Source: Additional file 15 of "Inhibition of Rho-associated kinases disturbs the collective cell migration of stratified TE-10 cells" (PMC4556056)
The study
The authors grow TE-10 cells, a human esophageal squamous carcinoma line, at high density on glass so that they pile up into a multilayered sheet. They scrape away about half of the sheet and follow the cells that remain, testing what Rho-associated kinases (ROCKs) and RhoA do, using inhibitors and siRNAs.

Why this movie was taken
It is one of the ROCK inhibitor movies, here with HA1077 (hydroxyfasudil; 5 µM in the methods). Green is H2B-GFP, a histone fusion that marks nuclei. It is a single panel with no labels, clock or scale bar; the glow of the cell sheet is at the bottom and the dark area is above. By the general methods, images were taken every 15 or 30 min for 48 h, starting 24 h after wounding; which interval was used here is not stated. Vehicle-treated controls and phase-contrast movies are in separate files.

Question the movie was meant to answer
How do the cells at the edge of the sheet, and those behind it, behave over time when ROCKs are inhibited with HA1077?

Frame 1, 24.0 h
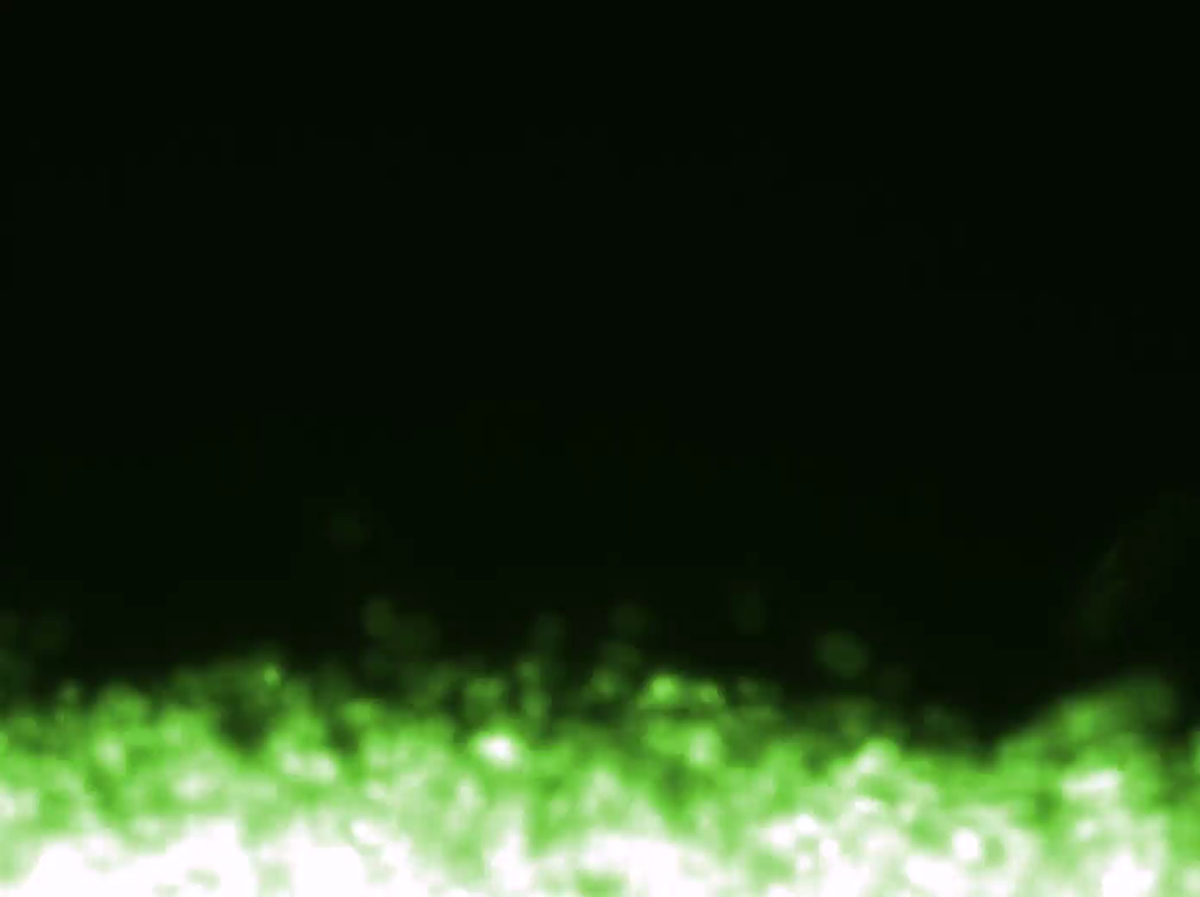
This is a stratified sheet of TE-10 esophageal carcinoma cells facing bare glass after wounding. H2B-GFP marks only nuclei, so lamellipodia and cell-cell junctions have to be inferred. In epithelia generally, edge cells extend Rac- and Arp2/3-driven protrusions into free space, while cadherin junctions couple them to followers. RhoA activates ROCK, which raises myosin II activity by phosphorylating its light chain and inhibiting the light-chain phosphatase. The resulting contraction retracts cell rears, tensions junctions and can restrain the margin. HA1077 blocks ROCK's ATP site, though it can also hit other kinases such as PKA. The test is whether lowering contractility frees edge cells, slows them, or breaks their coordination with the cells behind.

At 24 h, the sheet is still a dense, piled mass with an uneven front. Nuclear signal saturates deep in the sheet, where overlapping layers add out-of-focus light, and falls toward the margin, where the sheet is probably thinner. A few dim, separate nuclei sit just ahead, so some cells seem to have spread forward or loosened already; one stretch of the front bulges outward. Nearly all the glass beyond lacks nuclei. One frame cannot show whether those forward cells are advancing or remain attached through cytoplasm we cannot see.

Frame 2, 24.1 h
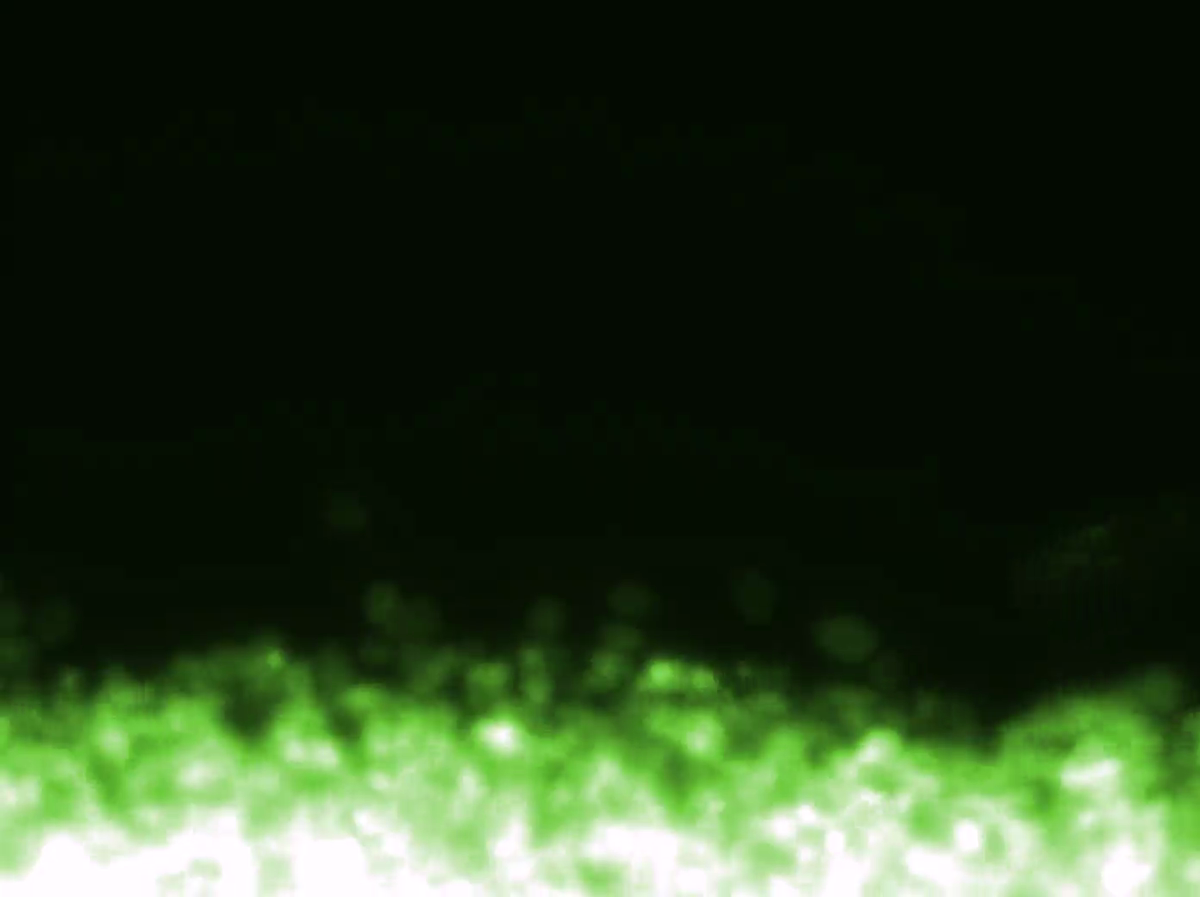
The sheet has not measurably reorganised over this short interval. Edge nuclei, the dim ones ahead of them and bright nuclei deeper in the sheet all shift toward the open glass by about the same small amount, keeping nearly the same neighbours and spacing. A sheet pulled by its leaders would more likely show a gradient, with front cells outpacing followers, and loosened cells would wander individually. This near-rigid displacement is therefore probably mostly stage shift, although a small coherent advance cannot be excluded without a fixed mark on the glass.

The forward nuclei persist as the same set, so they are probably cells at or near the glass rather than floating debris. They have gained little or no distance on the mass behind them, so there is no sign yet that ROCK inhibition is making them break away. The bulging stretch changes slightly in outline, too little to call an advance.

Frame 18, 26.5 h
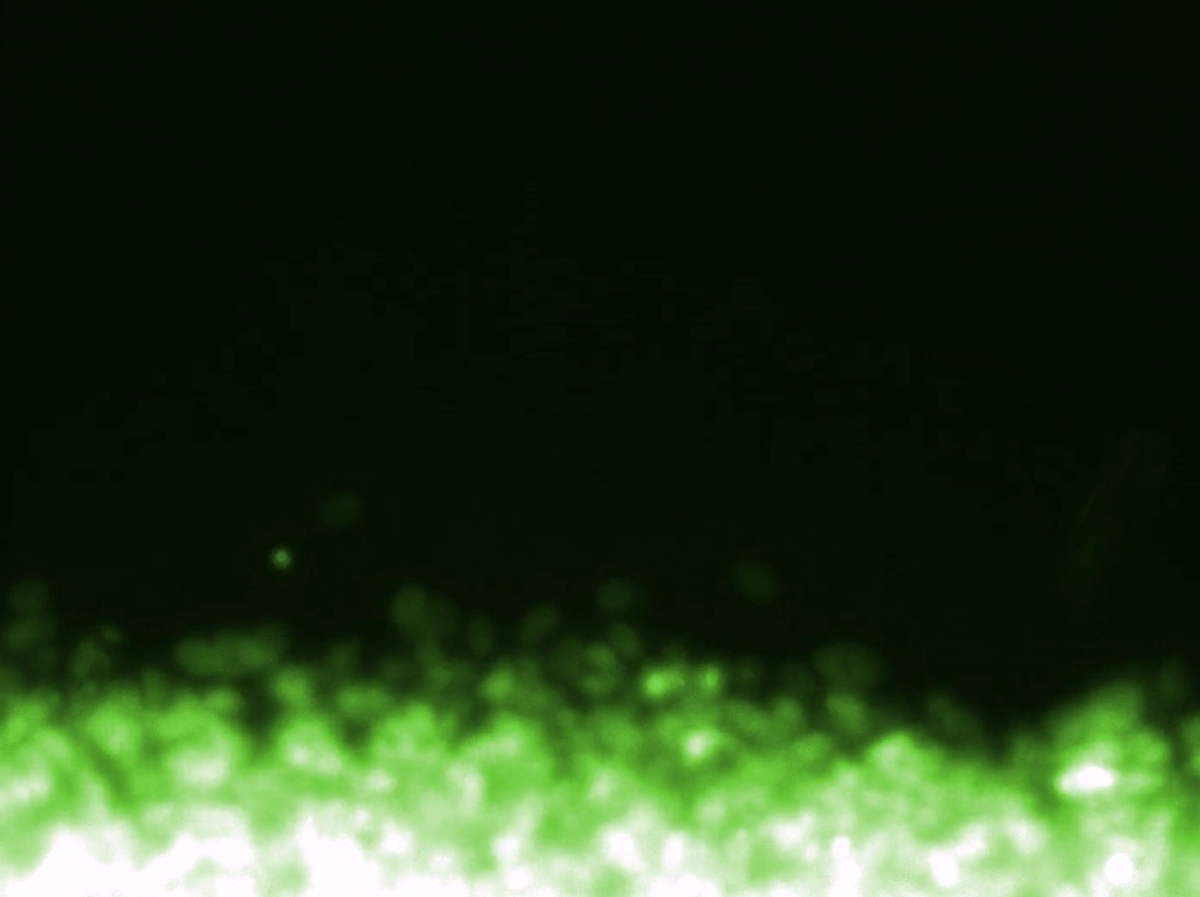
The margin is now loosening and rearranging locally, with little net advance onto the glass. Unlike the near-rigid displacement before, edge nuclei now move differently from one another: the large nucleus ahead of the notch beside the bulge settles back toward the sheet and dims, others shift sideways along the front, and the most forward ones barely move. New dim nuclei become distinguishable in the notch, and the bulge narrows, so cells there are changing neighbours or layers. The absence of continued forward drift supports reading the earlier shift as mostly stage movement.

Protrusion with weak traction, or cells still tethered to followers, could produce this shuffling. Reduced myosin tension under HA1077 may contribute, but these frames cannot assign it without the control. The bright pair at the edge resolves into separated spots; division, fragmentation or overlapping nuclei sliding apart are all possible. A compact bright speck ahead, absent until the last frame, is probably a drifting dead cell or fragment, not a migrant.

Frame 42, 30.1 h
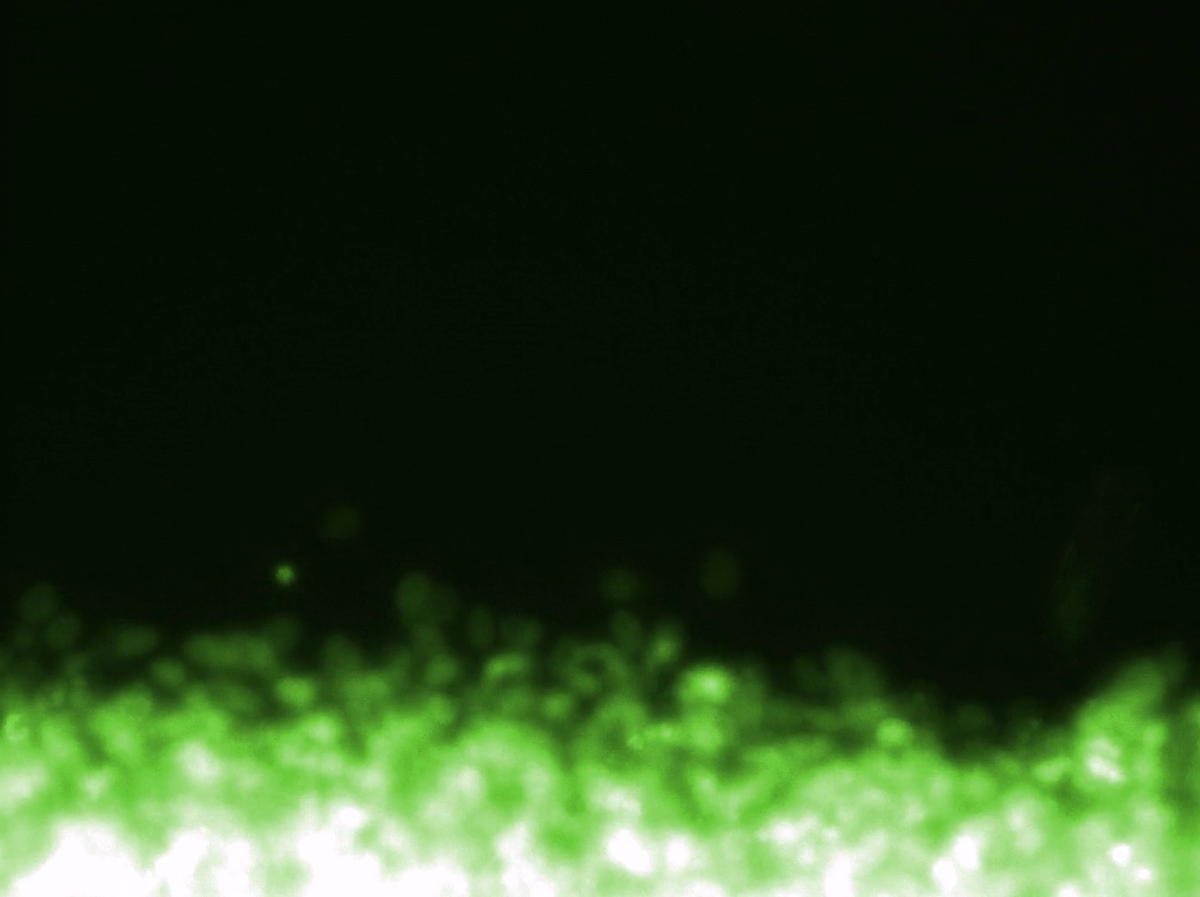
The margin is still exchanging and loosening cells without a clear net advance, now about six hours into the recording. The forward nuclei remain a sparse set and behave individually: one slides along the front by about a nuclear diameter, fastest early on, while its neighbour barely moves and the most distant one edges slightly back toward the sheet. These cells therefore lack shared, persistent outward polarity, perhaps because tethers or weak traction limit them.

Behind them, nuclei in the middle of the margin become easier to tell apart as the local glow fades, so piled cells there are probably thinning or changing layers. The bulge narrows and its tip leans outward while its saturated core dims, which suggests local reshaping of stacked cells rather than leader-driven streaming.

Of the two bright edge spots, one breaks up: part of it merges into its neighbour, while another part brightens and moves outward beneath a dim edge nucleus. Overlapping nuclei sliding past one another, or chromatin of a dying cell, fit this better than a division. The speck ahead hovers in place, so it is probably loosely attached rather than drifting freely.

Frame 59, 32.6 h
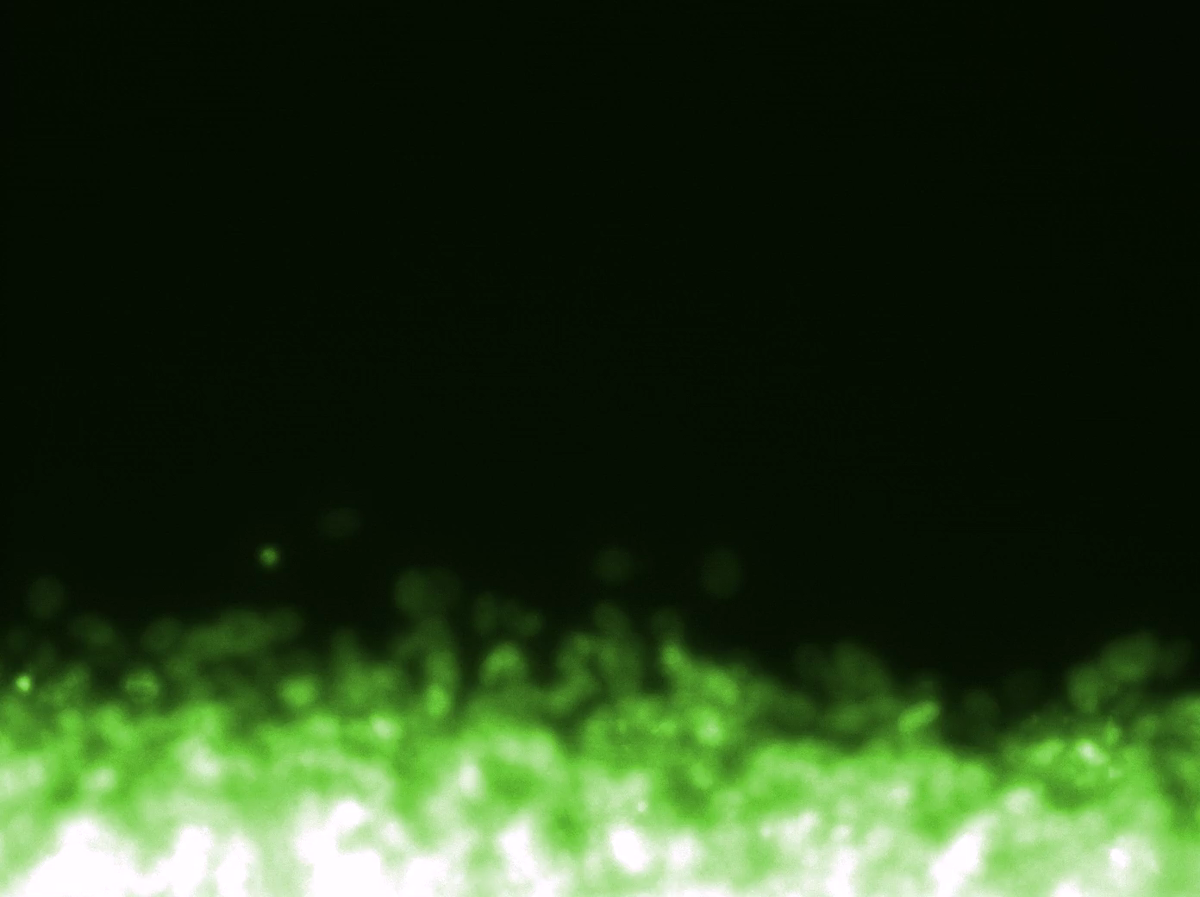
The margin is now thinning and edging outward, with the clearest loosening in the bulge. Its broad bright mass opens into separately visible nuclei and its saturated core shrinks late in the interval, so stacked cells there are probably sliding apart or changing layers. Several margin nuclei shift outward by up to about half a nuclear diameter while landmarks deep in the sheet stay put. Unlike the earlier rigid shift, this gradient supports a small real advance.

The two farthest nuclei ahead barely move, so the margin is closing on them rather than being visibly led by them. Lower ROCK-dependent tension could ease this spreading, but without the control that is a guess.

Beside the notch, one bright nucleus lengthens into a tilted bar: squeezing, rotation or a metaphase plate could explain it, but no chromatin separation is visible. The compact edge signal spreads and fades, which favours overlapping nuclei over persistent dying-cell chromatin. The speck ahead wanders back, then jumps outward, consistent with loose debris.

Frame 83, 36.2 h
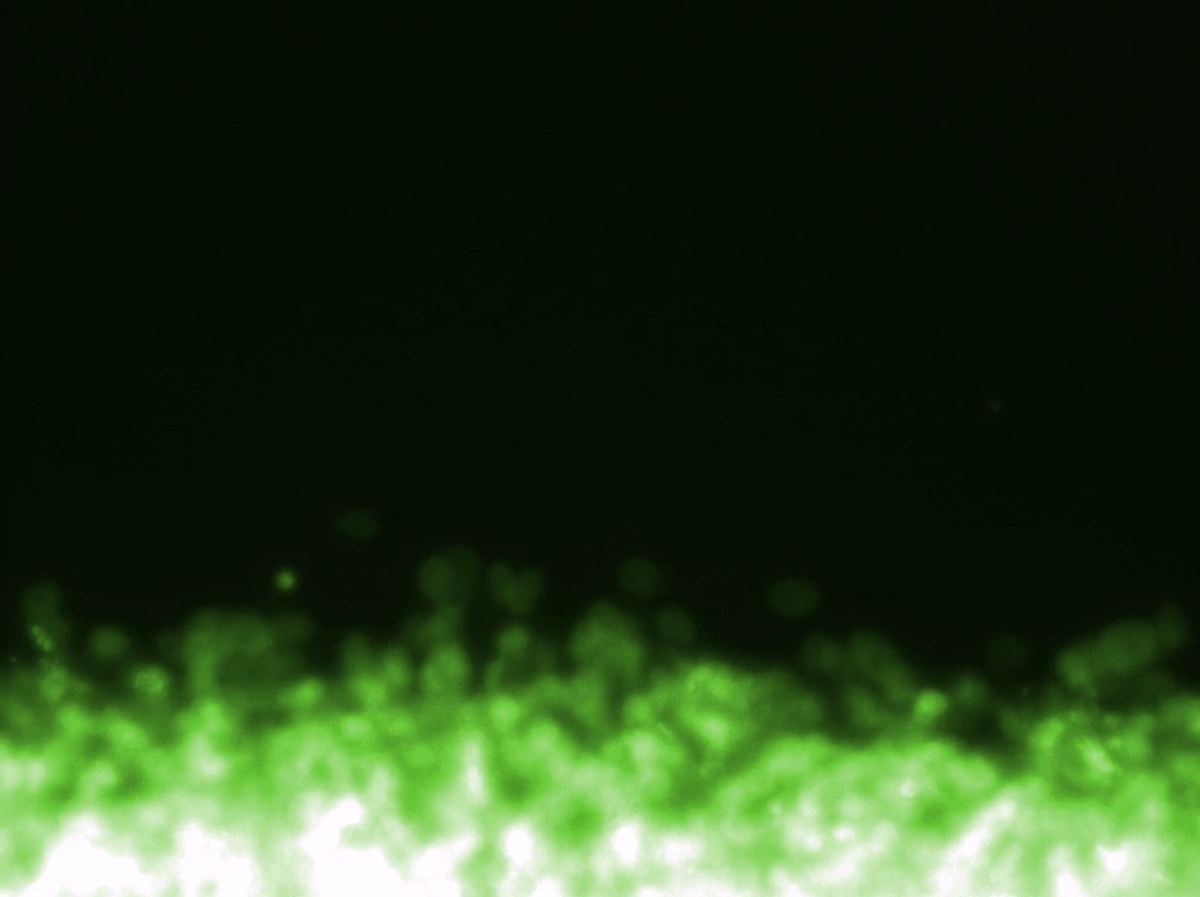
The margin keeps loosening and spreading slowly, but its cells do not move as one front. Dim nuclei in the middle of the margin advance by up to roughly one nuclear diameter, and others just behind become more distinct, while landmarks deep in the sheet stay nearly still. This strengthens the reading of a small real advance fed by local thinning.

The forward cells still do not lead it. One glides steadily along the front for nearly two nuclear diameters and slightly back toward the sheet, its nucleus turning lengthwise with the front; its neighbour follows more slowly, and the farthest nucleus drifts the same way by less than half a diameter. Such sideways travel implies motility without stable outward polarity; reduced ROCK-dependent tension or unseen tethers might contribute.

The bar-shaped nucleus beside the notch becomes compact without visible chromatin separation, favouring rotation or reshaping over division. At one end of the margin, a bright compact spot breaks into several granules just after 34 h, probably chromatin fragmentation in a dying cell. A faint speck far out on the glass appears too abruptly for crawling, so it is probably debris.

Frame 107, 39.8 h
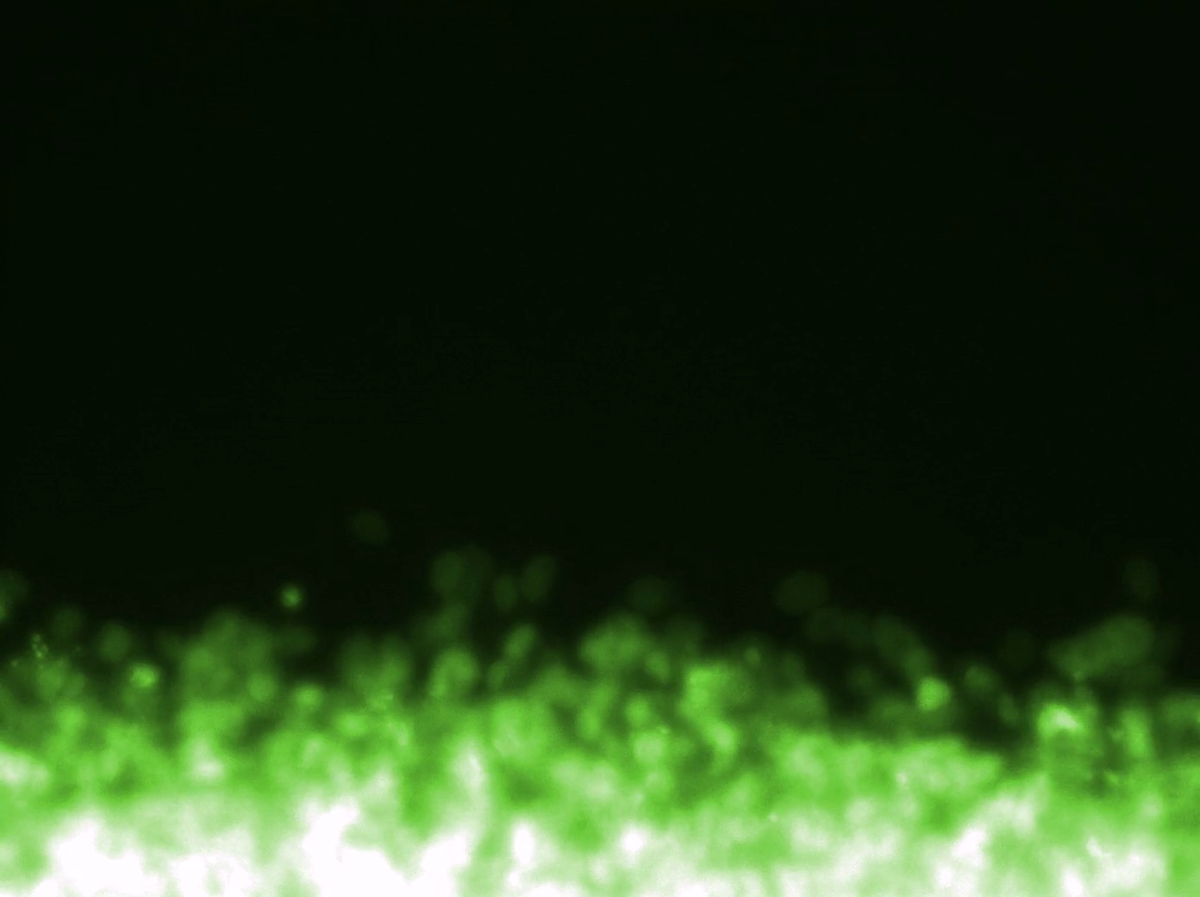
The margin keeps loosening, and its outward spread continues only very slowly, by a fraction of a nuclear diameter. The nucleus that earlier glided along the front stops there without turning outward, another forward nucleus settles slightly back, and the farthest one moves little. Sideways motility has therefore not become outward migration. A paired nuclear signal ahead of the middle margin separates into two nuclei, one leaning outward. The pair was already lobed, so overlapping neighbours sliding apart fits better than a division. Beyond the notch, one dim nucleus moves outward, mostly at the end, again as an individual. These cells probably protrude and exchange neighbours without shared polarity, whether through low ROCK-dependent tension or other limits.

Nuclei along and behind the margin become more separate, and a broad arc deeper in breaks up. Much of this appears abruptly in the last step, so a focus change may exaggerate the thinning.

The compact nucleus beside the notch rounds and stays single, giving no sign of division. A bright dot appears over one margin nucleus, then shifts off it, suggesting overlying debris or a dead-cell fragment. The far speck drifts outward and vanishes, supporting debris.

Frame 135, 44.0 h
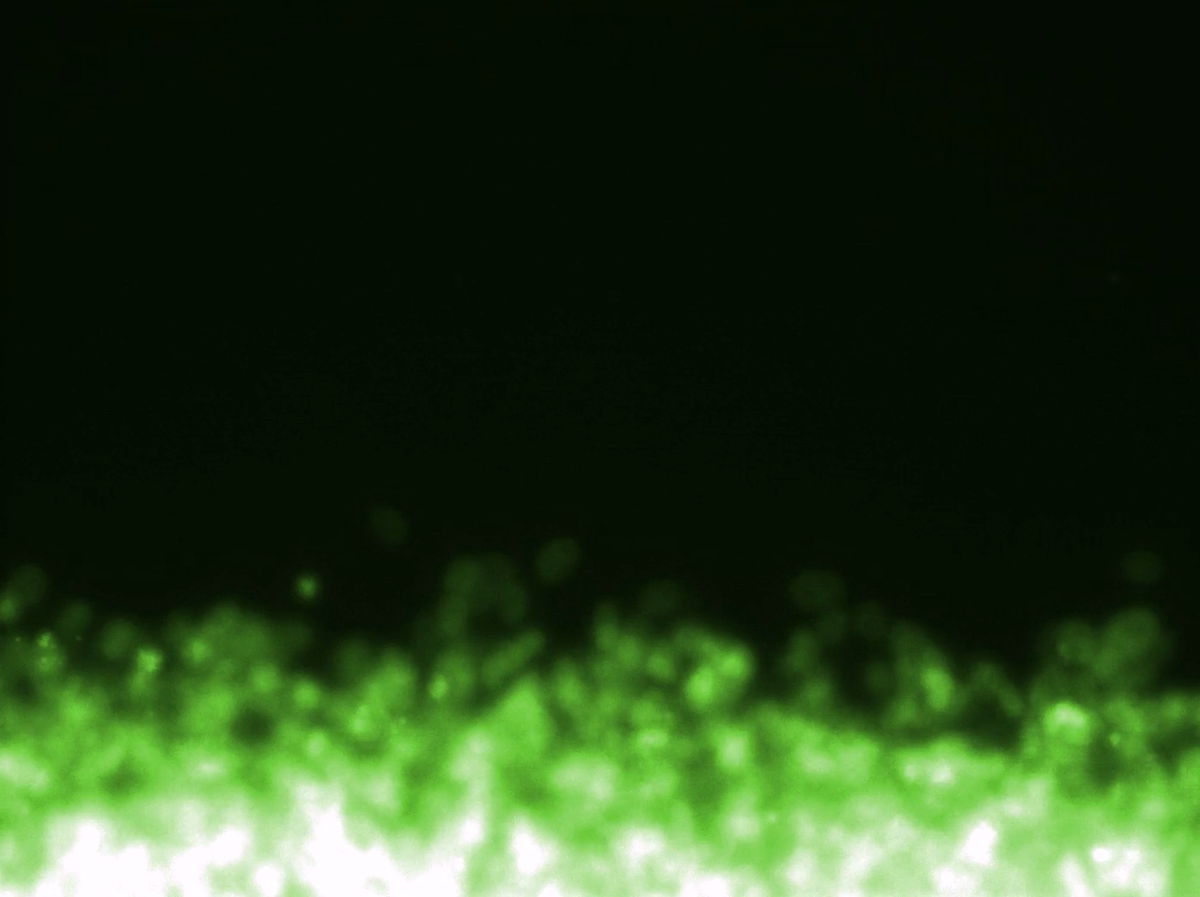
The margin is still opening up and its forward cells have resumed slow, mostly sideways travel, with little gain onto the glass. The farthest nucleus slides along the front by about half a nuclear diameter, mostly in the second half, and several other forward nuclei creep the same way while landmarks deep in the sheet shift less. Only the outward-leaning member of the separated pair clearly advances, moving obliquely. These cells are motile, but most are not directed outward; this weakens my view of wholly independent wandering, though a small stage shift may contribute.

Beside the notch, nuclei draw into a ring around a widening nucleus-poor gap, probably where overlying cells have slid aside; cytoplasm may still fill it. The compact nucleus there lengthens, and a smaller bright signal appears beside it near 42 h and then fades, so layer exchange fits better than division. Another margin nucleus stretches into a tilted rod, consistent with squeezing between neighbours. Elsewhere, a compact nucleus becomes granular, possibly chromatin fragmentation in a dying cell. HA1077's contribution remains unresolved without the control.

